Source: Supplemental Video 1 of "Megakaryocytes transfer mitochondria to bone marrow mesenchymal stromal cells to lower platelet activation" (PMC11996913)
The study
The authors co-culture mouse or human megakaryocytes (MKs, the cells that produce platelets) with bone marrow mesenchymal stromal cells (MSCs), and ask how contact between the two affects mitochondria, metabolism and platelet activation, in health and in sickle cell disease.

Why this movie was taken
It is a live view of the basic untreated mouse co-culture. Primary MKs from PhAM-floxed;E2a-cre mice, whose mitochondria carry a genetically encoded fluorescent protein (mito-Dendra2, called GFP in the paper), were placed on a confluent monolayer of unlabelled C57BL/6 wild-type MSCs. Only the MKs carried the label when the culture was set up. The mitochondrial (PhAM) signal is shown in white over grey brightfield; there is one panel. Confocal microscopy with a 63x oil objective, one image every 30 s for 30 intervals; the printed clock runs from 00:00:00 to 00:15:00 (15 min). Scale bar 10 µm. No label in the frames says which cell is an MK or an MSC, and the time since the start of co-culture is not stated.

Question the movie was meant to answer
Where is the labelled mitochondrial signal in the co-culture, and does it stay in place or move within or between cells during filming?

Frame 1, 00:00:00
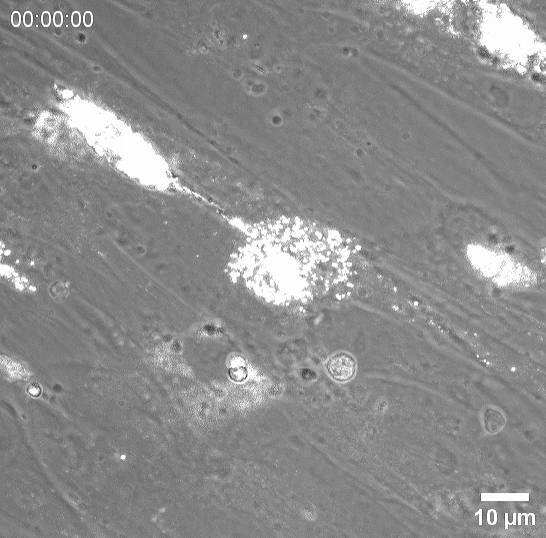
Megakaryocytes normally mature in the marrow against stromal cells, filling a large cytoplasm with organelles that will be packaged into platelets, while mesenchymal stromal cells (MSCs) form a supportive bed. Here the MSC sheet appears as broad, aligned, spread cells in brightfield. Because only the megakaryocytes brought mito-Dendra2, labelled mitochondria inside an MSC would imply transfer, but the marker alone cannot identify the cell holding them.

At the start, mitochondria are distributed very unevenly. Several compact or elongated bodies are so packed with signal that it saturates and hides individual organelles; these are probably megakaryocytes, although the elongated one lies tapered along the MSC axis and could itself be a heavily labelled stromal cell. The central cell, or labelled region, about 27 µm across, instead holds many separate round mitochondria around a dense mass. It could be a spread megakaryocyte or an MSC that has already received many mitochondria. A thin labelled strand, roughly 14 µm long, joins it to the neighbouring elongated body. This may be a tunnelling nanotube, a megakaryocyte process or a retraction fibre, and one frame shows neither continuous cytoplasm nor direction of travel. On the opposite side, sparse puncta line up along the MSC axis, as mitochondria or labelled fragments in a long, thin process would. The coming frames test whether these puncta and the strand's contents move, and whether any cross between cells.

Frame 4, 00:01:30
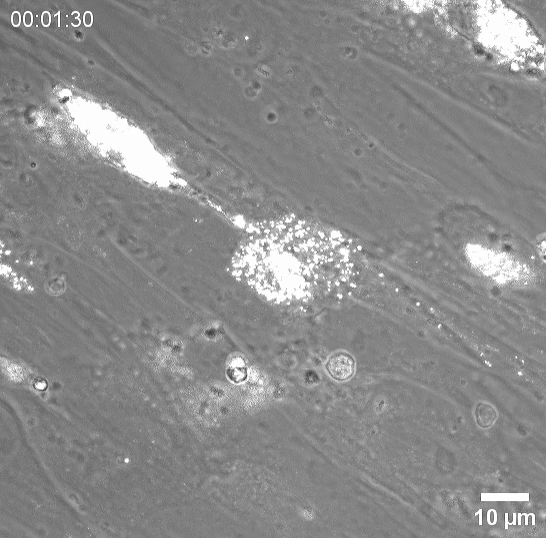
Mitochondria in the connecting strand rearrange within 90 s, but no net transfer between the two cells can be shown. The strand's labelled content, nearly continuous next to the elongated body for the first 30 s, thins out there, and by 1:30 its brightest stretch lies in the half nearer the central cell. The swelling at the junction persists and looks more compact. Mitochondria sliding outward along cytoskeletal tracks could do this, as could the strand bending or leaving focus. Motor-driven mitochondria in other cells can travel several micrometres in 30 s, so individual organelles may be lost between images.

The central cell keeps its dense mass and surrounding round mitochondria. Its signal looks sparser, but labelled cells across the field dim together, so photobleaching is likelier than a loss of mitochondria. On its far side, the two puncta nearest the cell barely move, while those farther along the MSC axis change position by a micrometre or more. This suggests they share a narrow process or cytoplasmic path, with some held and others free, although its owner remains unknown.

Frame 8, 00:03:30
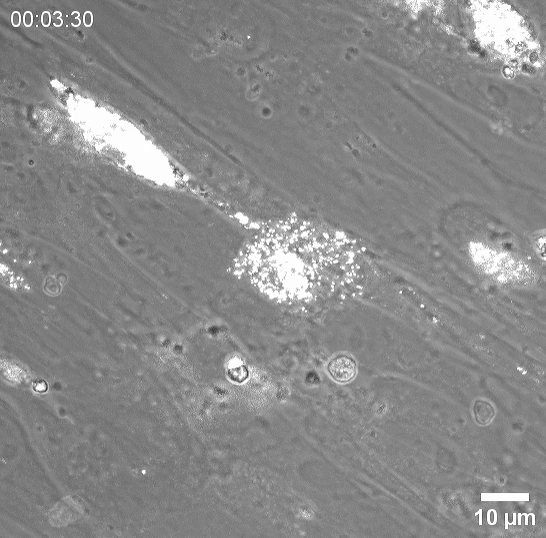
Mitochondria and other organelles keep rearranging inside the elongated, probable megakaryocyte, but none is seen crossing into the central cell. At its far pole, a labelled cluster extends outward by about 3 µm over two minutes, leaving dark, unlabelled granules between it and the main mass. Similar granules collect at the base of the connecting strand, where the mitochondrial signal withdraws or disperses. The cell outline tapers smoothly into this strand, which favours a cytoplasmic process over a very thin nanotube, though its far end could still merely touch the central cell.

The swelling at that contact stays put and stretches into a short row of mitochondria, with no clear forward movement. Beyond the central cell, puncta near it persist while some farther along disappear, by transport or by leaving focus. A lone labelled particle over the MSC sheet moves steadily, about 4 µm, perhaps as a mitochondrion inside an MSC or a drifting fragment.

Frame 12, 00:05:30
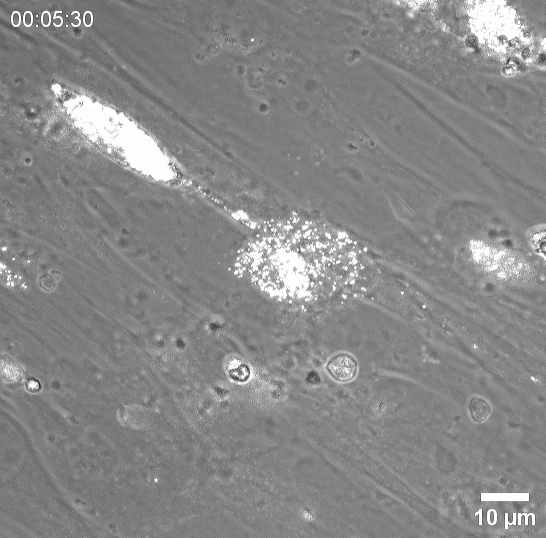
Mitochondria and unlabelled granules now share the process of the elongated, probable megakaryocyte. Dark granules lie at its base at first, then about midway along it at 4:30 to 5:00. Labelled signal reappears at the base by 5:00, and by 5:30 small mitochondria are strung along most of the strand. This weakens the idea that mitochondria were leaving it and fits back-and-forth organelle traffic. The row at the contact with the central cell stays anchored, so transfer is still not shown. At the opposite pole, the labelled cluster stops advancing. Mitochondria thin along one flank of the body while its outline sharpens, so a focal change may contribute.

Beyond the central cell, two puncta hold position while farther ones reposition. Some may be moving several micrometres outward, but their identities are uncertain between images. The lone particle over the MSC sheet keeps a straight, even pace of about 1.5 µm/min, slow for a motor-driven run, so passive drift remains plausible.

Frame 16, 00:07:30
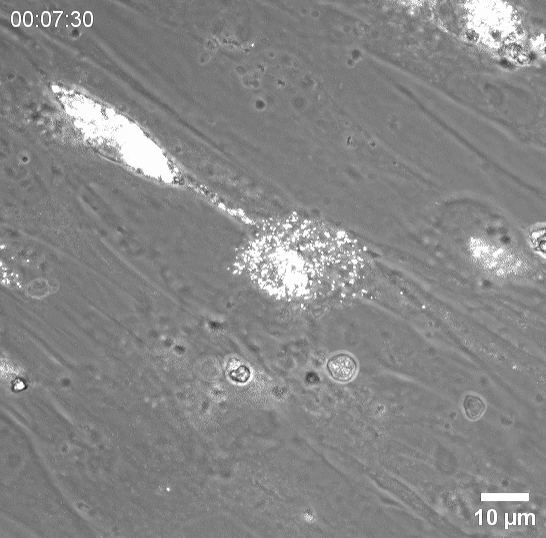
Mitochondria packed at the contact now spread back along the process of the elongated, probable megakaryocyte, opposite to the direction of a transfer into the central cell. The compact swelling loosens from about 6:00 into separate mitochondria, and the row extends some 3 µm toward the elongated body by 6:30 to 7:00. Its far end stays at the junction, so the earlier "anchored" description holds only there. Mitochondria spacing out along microtubules would fit, as would newcomers from the body joining the row. Dark granules share the process. Signal also clears from one flank of the body, perhaps by redistribution or focus.

Beyond the central cell, which barely changes, the two near puncta hold. A farther one, if it is the same organelle throughout, moves outward about 9 µm in two quick steps separated by a pause, resembling motor-driven stop-and-go transport. The lone particle keeps its pace, while several loose, unlabelled cells shift the opposite way, so a single shared fluid flow is unlikely to explain it.

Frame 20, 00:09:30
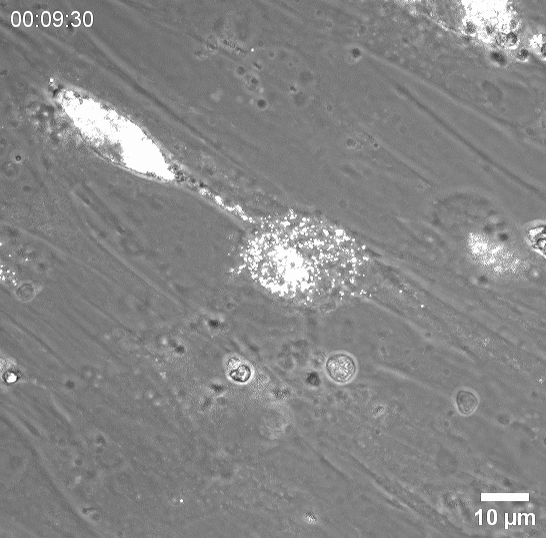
Mitochondria in the process of the elongated, probable megakaryocyte keep creeping back toward its body, with no advance into the central cell. The leading clump moves another 1.5 µm that way, while the row's other end stays close to the junction, so the row stretches into separate clumps instead of shifting as a whole. The fainter mitochondria between this clump and the body fade or leave by 8:00, making dark granules prominent there, and reappear by 9:30. Slow transport towards the cell body or cytoplasmic flow would explain the clump's movement, though 30 s sampling could miss a brief crossing.

At the opposite pole, two labelled clumps extend by 8:00; by 9:30 one small spot remains at the tip, with dark granules between it and the main mass. This again suggests local organelle sorting, probably with some focal change.

The central cell's dense mass and the two near puncta beyond it persist, but a small group of mitochondria at its free margin starts to be drawn inward after 9:00. A farther punctum appears still farther out, but its path is not continuous enough to confirm identity. The lone particle over the MSC sheet continues steadily at nearly 2 µm/min, still compatible with drift.

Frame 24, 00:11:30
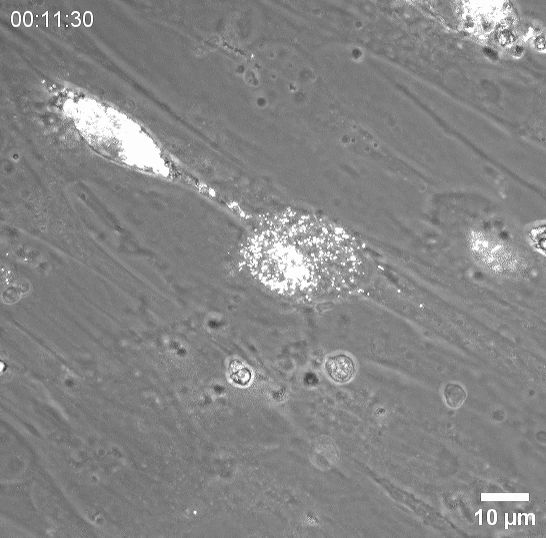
Mitochondria in the elongated, probable megakaryocyte's process separate into two groups because the leading ones keep moving back toward its body while those at the junction lag. The row holds together to 10:00, then parts. By 11:30 one cluster, having travelled about 2 µm, lies midway along and another sits near the junction, with a gap of about 3 µm and dark granules still at the base. The elongated body itself shifts about 1 µm the same way, so part of this is probably the process being pulled and part transport within it. The near-stationary junction cluster gives no sign of being drawn across.

At the opposite pole, several small labelled bodies line up beyond the main mass, the outermost about 1.5 µm farther out, among dark granules. One flank of the body still excludes signal, perhaps where the nucleus lies.

In the central cell, the small marginal group finishes drawing inward by 10:00. On the far side, a short labelled body that had been sitting at the edge of the cell's mitochondria leaves it between 10:30 and 11:00 and moves about 3 µm outward by 11:30, toward the two near puncta, which hold. A mitochondrion travelling along the central cell's own tapering cytoplasm would look like this. The lone particle continues at about 1.9 µm/min; a loose, unlabelled cell now moves roughly the same way, so local fluid drift is more plausible than I suggested earlier.

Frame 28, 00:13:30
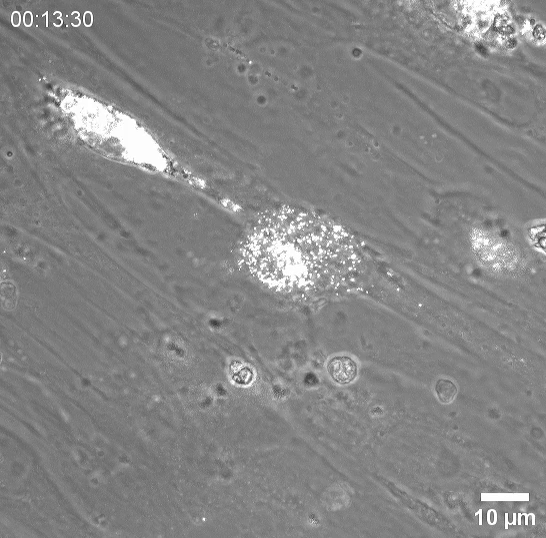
Mitochondria in the process between the two cells continue back toward the elongated, probable megakaryocyte, and those at the junction now join them. The midway cluster retreats about 3 µm, mostly after 12:30, and the junction cluster withdraws steadily by about 2 µm, so the near-stationary junction cluster noted earlier has started to move. The gap between the clusters widens from about 3 to about 4 µm, and the elongated cell itself shifts about 1 µm the same way. The process may therefore be contracting or being pulled along with its contents, but the clusters outrun the cell, so transport within the process is also likely. The wider gap in signal at the junction argues against net delivery here, but does not show that the contact has broken.

Beyond the central cell, the two near puncta hold while the body that left its edge moves roughly 2 µm farther outward, favouring transport over a focal change. The lone particle slows to about 1.2 µm/min, while nearby loose cells move in differing directions, so drift remains possible but uneven.

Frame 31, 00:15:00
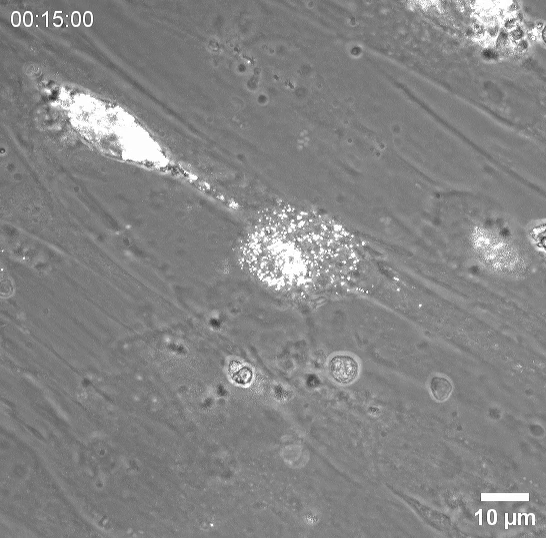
Mitochondria in the process of the elongated, probable megakaryocyte spread out again without a visible crossing into the central cell. The two clusters persist at 14:00, then break up by 14:30. At 15:00, small separate mitochondria sit about 3 to 4 µm apart along the process, with dark granules still at its base. The leading ones travel another 2 µm and reach the base region, while the row's junction end retreats less than 1 µm and the cell body shifts only about 0.5 µm. The row is therefore being stretched within the process, which transport along shared tracks explains better than contraction of the whole process.

Beyond the central cell, the two near puncta hold and the third probably advances another 1 to 2 µm. The lone particle continues at about 1.2 µm/min.

From 6:00 to 15:00 the leading mitochondria have gone some 10 µm toward the elongated body, and the signal-free gap at the junction has opened to about 5 µm, so the visible net movement is away from the central cell. Transfer between cells remains unproven: the central cell was already full of labelled mitochondria when filming began, and its identity is unresolved.

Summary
Megakaryocytes carry abundant mitochondria, and those labelled with mito-Dendra2 lie here on an aligned stromal sheet. At 0:00 an elongated, probable megakaryocyte is packed with mitochondria and extends a process to a central cell, or labelled region, holding many separate round mitochondria around a dense mass.

Mitochondria in the process first rearrange without a lasting direction: signal near its base thins by 1:30 and returns by 5:30, while a clump stays at the junction. From about 6:00 that clump opens into a row whose leading end creeps back toward the elongated body, about 10 µm by 15:00, or slightly over 1 µm/min. The row parts into two clusters by 11:30, the junction end joins the retreat by 13:30, and separate mitochondria are spread along the process at 15:00. The elongated cell shifts about 2 µm the same way after 9:30, so cell movement accounts for part of the retreat but not most of it. The pace is slow beside the rapid mitochondrial transport known in axons (PMC10011603); short runs with long pauses, or cytoplasmic flow, could give it. Dark granules share the process.

The central cell keeps its general arrangement, apart from a small marginal group drawn inward between 9:00 and 10:00. Beyond it, two puncta hold throughout, shifting less than 2 µm. A third labelled body leaves the edge of the central cell's mitochondria after 10:30 and moves outward about 7 µm by 15:00.

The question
The movie answers this partly. Labelled mitochondria are concentrated in several bodies, in the process, in the central cell and in sparse puncta along the stromal axis. They do not all stay in place: those in the process move mainly toward the elongated body from 6:00, and one body leaves the central cell's edge along the stromal axis after 10:30.

No organelle can be followed from one cell into another. The junction end of the row finishes about 5 µm from the central cell's signal, having begun in contact with it, the opposite of visible net delivery. In the study's companion movie with photoconverted mitochondria, a small group leaves a compact megakaryocyte and reaches the stromal cell within about 3 min, so 30 s sampling can catch such an event, although faster or out-of-focus transfer could be missed. The central cell is already labelled at 0:00, so earlier transfer remains possible, and no stromal or membrane marker shows who owns which mitochondria. Labelled cells across the field dim during filming, probably by bleaching, so falling signal does not by itself mean export.

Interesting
1. Mitochondria and dark granules often occupy different stretches of the process and far pole (3:30, 9:30, 11:30). They may use different motors or compete for tracks. I am fairly sure of the separation, less of its cause. Granule and microtubule dyes, faster z-stacks and nocodazole would test this.

2. The central cell's mitochondria are separate and rounded, unlike the packed mass next door. They could be received mitochondria, fragmented mitochondria or simply better resolved in a flatter cell. The contrast is clear, but its meaning is uncertain. Stromal and membrane labels, a membrane-potential dye and photoconversion of Dendra2 in only the elongated cell would separate these.

3. Rounded bodies, roughly 2 to 3 µm across, are visible beside another heavily labelled cell by 2:00 and become more numerous to 15:00, while its signal recedes. They could be blebs, platelet-like fragments or attached debris, and bleaching probably contributes to the signal loss and may simply uncover some of them. Confidence is low. CD41, annexin V and a viability dye, with z-stacks, would distinguish them.

